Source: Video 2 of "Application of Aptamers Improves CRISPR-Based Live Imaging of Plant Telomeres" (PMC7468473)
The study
The authors build CRISPR imaging constructs for plants. A dead Cas9 (dCas9, which does not cut) is guided to telomere repeats by a guide RNA carrying MS2 or PP7 aptamers; coat proteins fused to fluorescent proteins bind these aptamers. They test the constructs in Nicotiana benthamiana leaves transformed transiently with Agrobacterium.

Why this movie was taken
To follow telomeres in living leaf nuclei together with a fluorescent chromatin protein. The plant line expresses CFP-tagged histone H2B, and the leaf also received the telomere-targeted dCas9:2xMS2:GFP construct. Three panels are stacked; their colours match GFP (telomere construct, green, top), CFP-H2B (chromatin in the nucleus, cyan, middle) and the merge (bottom). The panels carry no marker names. Live imaging in the paper was by confocal microscopy with a 40x water objective. The printed clock runs from 0 to 1140 s over 20 frames, so about 60 s apart if evenly spaced. Scale bar 5 µm.

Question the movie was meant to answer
How is the telomere-targeted GFP signal distributed in the nucleus, and does its position change over time, relative to the nucleus as a whole?

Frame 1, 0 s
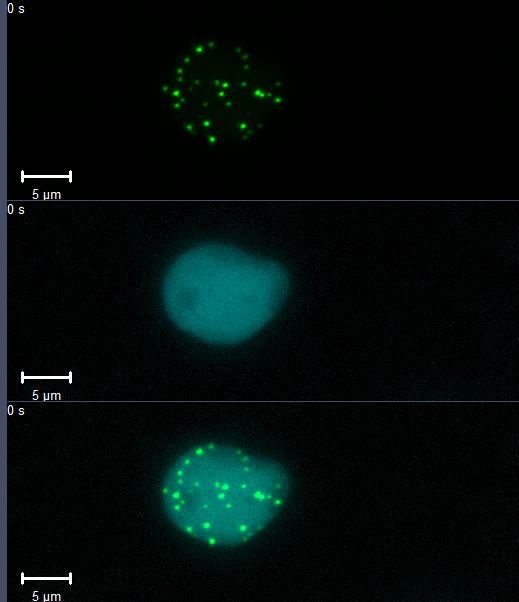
This is a single leaf-cell nucleus of *N. benthamiana*, with its chromatin marked by CFP-H2B and its chromosome ends marked by a CRISPR label. Telomeres are long arrays of a short repeat, so many dCas9-guide RNA complexes can bind side by side. Each guide carries MS2 aptamers that recruit GFP-tagged coat protein, concentrating GFP at each chromosome end. Because dCas9 does not cut, the DNA should stay intact.

The H2B signal fills a rounded nucleus about 12 by 9.5 µm, with a blunt bulge on one side and no condensed chromosomes, so the cell is in interphase. A dimmer patch near the opposite edge is probably the nucleolus, which is poor in chromatin; a smaller, fainter patch lies toward the bulge. Roughly 30 GFP foci overlie the chromatin above a very faint nucleoplasmic haze. Many line the nuclear edge. Others appear across the middle, but one flat view cannot say whether these are deep inside or against the upper or lower envelope. This species has 38 chromosomes, hence 76 ends before replication; in other live leaf nuclei of it, about 22 CRISPR foci were seen on average, and hybridisation also found fewer signals than ends, read as clustering (PMC5599988). Here ends may share a focus, be too dim or lie out of focus.

The H2B outline provides the reference for the coming test: whether telomeres move within the chromatin or are merely carried along by the nucleus.

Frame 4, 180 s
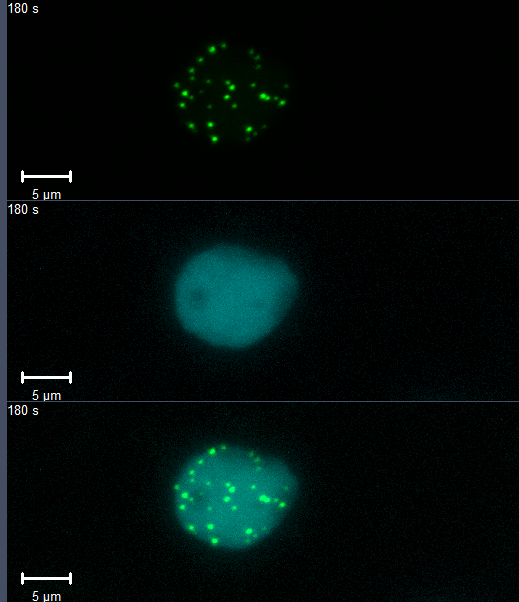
The whole nucleus is moving and carrying its telomeres with it. The telomere array turns by about 4° in the image plane during the first minute, then mainly drifts toward the bulged end, by about 0.3 µm and then 0.5 µm, with little further turning. The H2B outline also ends up about 1 µm toward the bulge, but does not clearly turn with the array. It becomes only marginally shorter, so tilt or slight deformation is possible.

The telomere pattern is largely preserved, as expected if interphase chromatin holds chromosome ends within small territories. One central pair does close from roughly 0.8 to 0.65 µm and reorients in the last minute, possibly local chromatin motion, but a change of depth could mimic it.

In Arabidopsis roots and leaves, myosin XI-i recruited to the nuclear envelope moves nuclei (PMC4765795); a similar pull or cytoplasmic streaming is plausible here. Stage drift alone would not rotate the telomere array, though tissue movement could.

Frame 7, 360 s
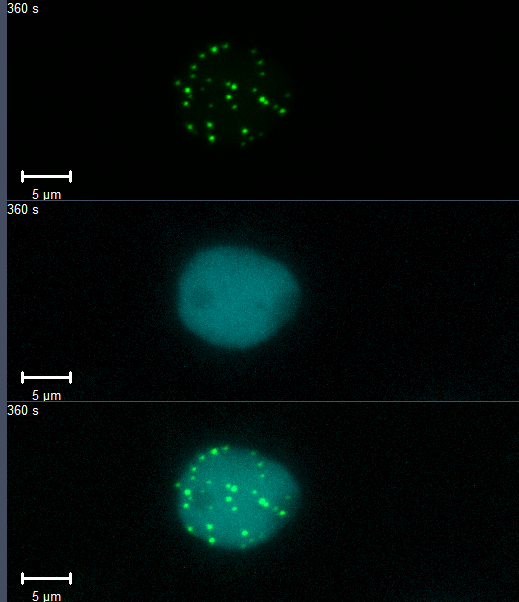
The nucleus wanders and then turns, so motion of the whole organelle still explains most telomere displacement. The telomeres shift about 0.27 µm toward the bulged end in the first minute and as far again toward one long side in the second. In the last they step back by about 0.33 µm while the array swings by about 5°, with foci at opposite ends moving in opposite directions. Such intermittent motion fits changing cytoskeletal pulls or streaming, though neither is visible here.

The nucleus also changes shape: the indentation beside the bulge smooths out, and two nearby peripheral telomeres separate from about 0.8 to 1.3 µm, suggesting local deformation or tilt. The central pair noted earlier reopens to about 1.1 µm, then closes again to 0.6 µm, so its approach was not a lasting association.

In the last minute the telomeres step back while the H2B outline moves nearly 0.5 µm toward the bulge. The outline had made the same backward step one minute earlier, so the H2B signal seems to have been recorded later in each cycle than GFP. A timing offset therefore explains the relative shift better than mass telomere migration. Neighbour order persists, consistent with chromatin confinement.

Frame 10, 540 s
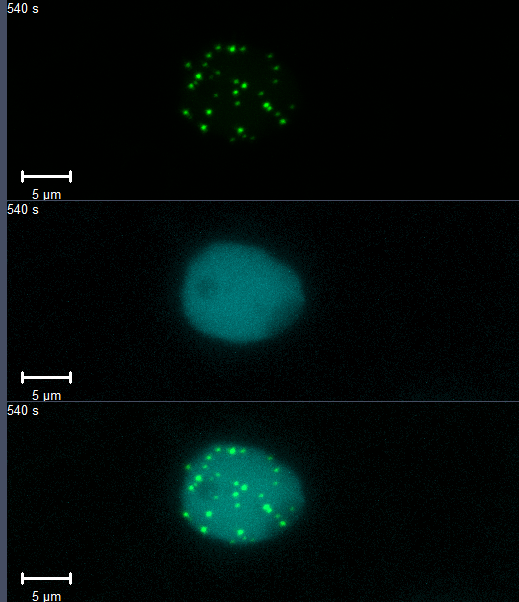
The nucleus now makes its largest turn so far, sweeping its telomeres around together. Lines joining widely separated foci rotate by about 14 to 18° in one sense, fastest in the middle minute, while the H2B outline shifts about half a micrometre toward the bulge and to one side. The presumed nucleolus and the bulge swing the same way, by roughly 14 to 17°. That closely matches the telomeres, so the whole organelle rotates and no slippage of chromatin inside the envelope is needed. Sustained turning suggests off-centre pulling or drag, probably cytoskeletal, although no filaments are labelled.

Peripheral telomeres travel up to about 2 µm yet keep their neighbour order, as expected of confined chromosome ends. Small local motion remains: the central pair reopens from about 0.6 to 0.9 µm, mostly in the last minute, while a third focus nearby approaches one member and then backs away. These reversals fit constrained chromatin jiggling, though changes in depth could contribute.

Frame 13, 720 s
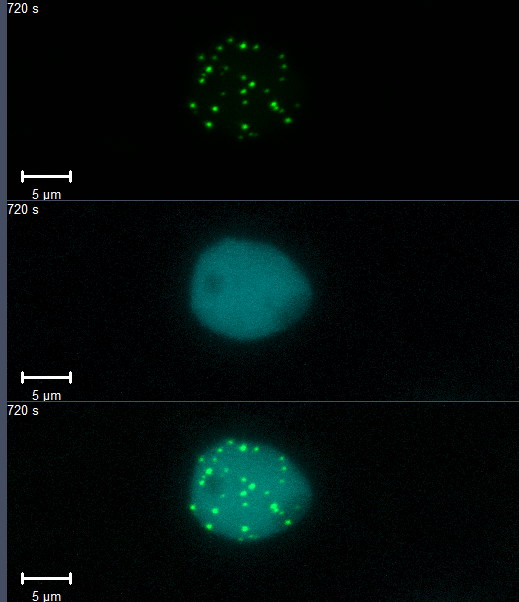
The nucleus keeps carrying its telomeres toward the bulged end, again alternating between drifting and turning. In the first minute the array mainly shifts, by nearly 0.5 µm; in the second it turns by about 5°, with foci on opposite sides moving in opposite directions; in the third it mostly shifts again, by about 0.35 µm. Overall, the H2B outline, presumed nucleolus and mean telomere position all move 0.8 to 0.9 µm in the same direction, so bulk chromatin slippage inside the envelope is not needed here. Switching between drift and rotation could reflect changing cytoskeletal pulls or streaming on a loosely held nucleus.

Local motion rides on top. The line joining the brightest edge telomere to one neighbour swings back and then forward, ending about 16° from its start, against about 4° for the array, as the H2B edge there becomes more angular; these telomeres may follow envelope deformation, although tilt could contribute. The central pair's spacing fluctuates between about 0.75 and 1.1 µm without lasting closure, supporting confined chromatin jiggling.

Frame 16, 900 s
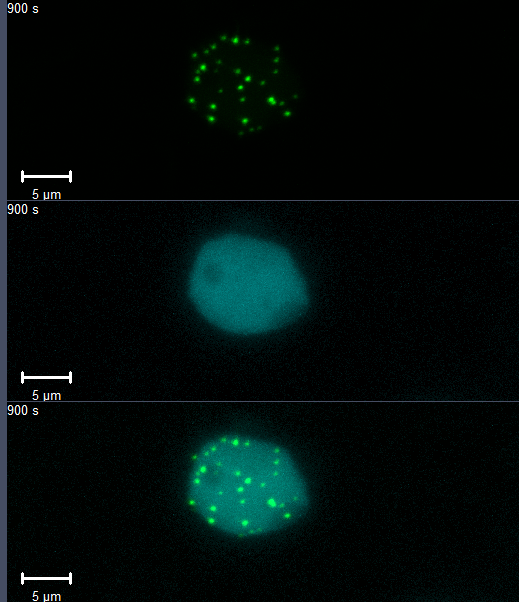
The telomeres first turn back as one array, then fall out of register with the H2B-marked nucleus. In the first minute they swing about 6° together, reversing part of the earlier rotation, with foci on opposite sides moving in opposite directions; they then pause, and shift about 0.3 µm away from the bulged end in the last minute.

Over that last minute the H2B outline instead moves about 0.45 µm toward the bulge, and the bulge swings forward again by about 10°, while the telomeres turn only slightly. Some peripheral telomeres sit on or just beyond the H2B edge, as a few have throughout. Chromosome ends have not plausibly left the chromatin. So far the telomere array has tended to repeat each step of the H2B outline about a minute later. The GFP signal therefore probably shows the nucleus slightly earlier in each cycle than H2B does, and a fast turn pulls the two apart. Real chromatin slippage is less favoured.

Two telomeres opposite the bulge close from about 1.6 to 1.2 µm in the last minute, through tilt, deformation or local chromatin motion. The central pair that had approached earlier now opens from about 1.1 to 1.45 µm and then narrows to about 1.3 µm, while the brighter member keeps about 1.1 µm from another neighbour. Neighbour order persists, so this is local motion within a held pattern.

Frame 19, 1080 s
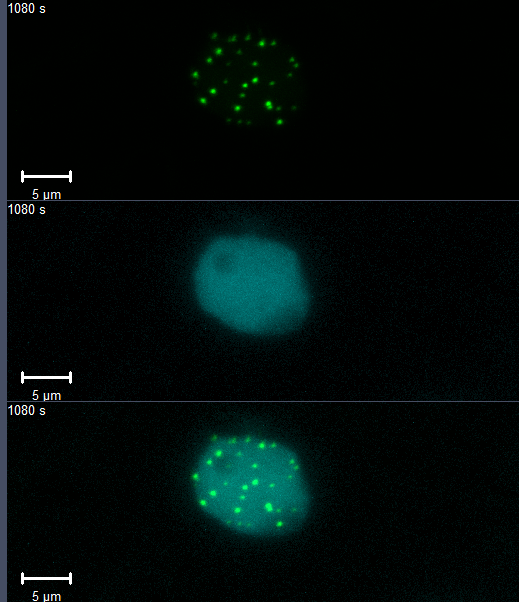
The nucleus makes its largest turn so far and carries its telomeres with it. Lines between widely separated foci rotate about 17 to 26° in one sense: about 12° in the first minute, then 6°, then 3°. The presumed nucleolus swings by a similar 21°, mostly in the first minute, which shows the chromatin interior and the chromosome ends turning together rather than sliding past each other. The H2B landmarks had begun this swing a minute before the telomeres, as expected if H2B is recorded later in each cycle. Some edge telomeres still sit on or just beyond the H2B rim, where deformation or a small offset between imaged planes may add to the timing effect.

The array also narrows by about 8% along one axis (one span shrinks from about 8.6 to 7.1 µm) and lengthens by about 5% across it. The H2B area falls by about 5% and both signals weaken, suggesting that the nucleus tilts, deforms or partly leaves focus; some bleaching is possible. Two edge telomeres close from about 1.1 to 0.7 µm. The central pair moves the other way: it opens to about 1.65 µm and its axis pivots by about 55°, far more than the array, so one of these chromosome ends has shifted locally or changed depth. The brighter member keeps about 1.1 µm from its other neighbour, and that line turns with the array.

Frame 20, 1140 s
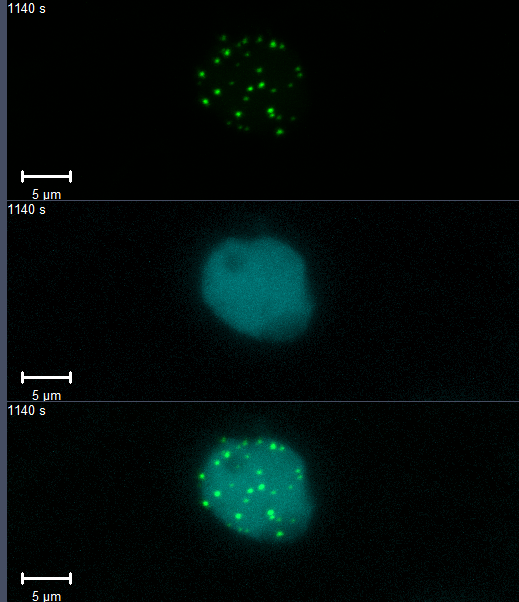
The nucleus keeps turning in the same sense and carries its telomeres on toward the bulge. Lines between distant foci rotate by about 5 to 9°, so the turning no longer slows, and both the array and the H2B outline shift by roughly 0.7 µm. The array lengthens by about 4% on one axis and narrows by about 3% across it, while a shallow notch deepens in the H2B edge near the presumed nucleolus. The outline's length and area barely change, so local deformation or tilt of the organelle fits better than overall stretching, perhaps under uneven cytoskeletal load.

Telomeres opposite the bulge still sit on or beyond the H2B edge. With the nucleus moving this fast, the later recording of H2B remains the likely main cause, with the changed edge shape adding to it.

Two close pairs open slightly. One, near the bulge, has been resolvable since the start at about 0.4 to 0.5 µm, and the other, by the notch, had been resolved earlier and merged a minute ago. These are therefore neighbouring signals, probably separate chromosome ends, that stay close rather than foci newly splitting. Elsewhere neighbour order holds: telomeres mostly travel with the nucleus, with small local movements added.

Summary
This interphase leaf nucleus travels and turns in bouts, and its telomeres travel with it. dCas9:2xMS2:GFP marks chromosome ends because many guide complexes gather on each telomere repeat array; CFP-H2B marks the chromatin around them. About 30 foci are visible throughout. From 0 to 360 s the nucleus mainly drifts and turns by about 9°. It turns by another 16° by 540 s, then drifts with a small turn to 720 s, turns back by about 6° by 780 s, and turns 25–31° more from 900 to 1140 s. Net, the telomere array moves roughly 3 µm and the H2B outline 3.6 µm. Lines between telomeres rotate about 48–56°, and the presumed nucleolus swings by a similar 50°. Neighbouring telomeres keep their order, as expected if chromatin tethers them, while close pairs change by up to about a micrometre. The outline also changes shape: an early indentation smooths out and a notch forms by 1140 s. Cytoskeletal pulling or streaming probably drives the motion, but neither is labelled.

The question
The movie answers most of this. The telomeric GFP signal forms discrete foci, many near the nuclear edge and others over the middle at unknown depth, above a faint nucleoplasmic haze (0 s). Their positions change, mostly because the whole nucleus carries them. The H2B signal runs ahead of GFP by roughly 40 s in each cycle: the outline's steps match the telomeres' next step far better than their current one, as expected if H2B was recorded later. Once this is allowed for, the presumed nucleolus and a second chromatin-poor patch keep nearly fixed places within the telomere pattern from 0 to 1140 s, so the edge mismatches (360, 900 s) need no chromatin slippage. Smaller relative movements remain, about 0.5 µm (root mean square) over the movie after drift and rotation are removed. The central pair shows them best: it closes to 0.6 µm at 360 s and opens to about 1.65 µm at 1080 s. Depth changes and deformation could supply part of this, so true motion within chromatin is not firmly measured. In earlier work on this species, distances between telomeres changed by up to 2 µm over 30 min (PMC5599988).

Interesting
1. The nucleus rotates in bouts and partly reverses (720–780 s). This could reflect changing off-centre pulls through the envelope. Rotation is well supported, because telomeres and chromatin landmarks turn alike; its cause is a guess. Image labelled actin and microtubules, then depolymerise each or inhibit myosin, with fiducials to exclude tissue movement.

2. About 30 foci represent 76 or more chromosome ends, and one bright focus near the bulge is a doublet that keeps a spacing of 0.4–0.5 µm in every frame. Some ends may associate, which could help organise interphase chromosomes. The lasting closeness is fairly certain; physical association is not, because a flat view can superimpose foci and miss others. Use three-dimensional super-resolution imaging, counts and telomere FISH.

3. One flank of the bulge is dim in H2B from about 360 s onward and turns with the nucleus, while the flank on the other side of the bulge brightens. A roll of the nucleus would do this, but a thin, deformable lobe is also possible. Confidence is low. Z-stacks with an envelope marker and a DNA dye, taken with simultaneous channels, would separate these and remove the timing offset.

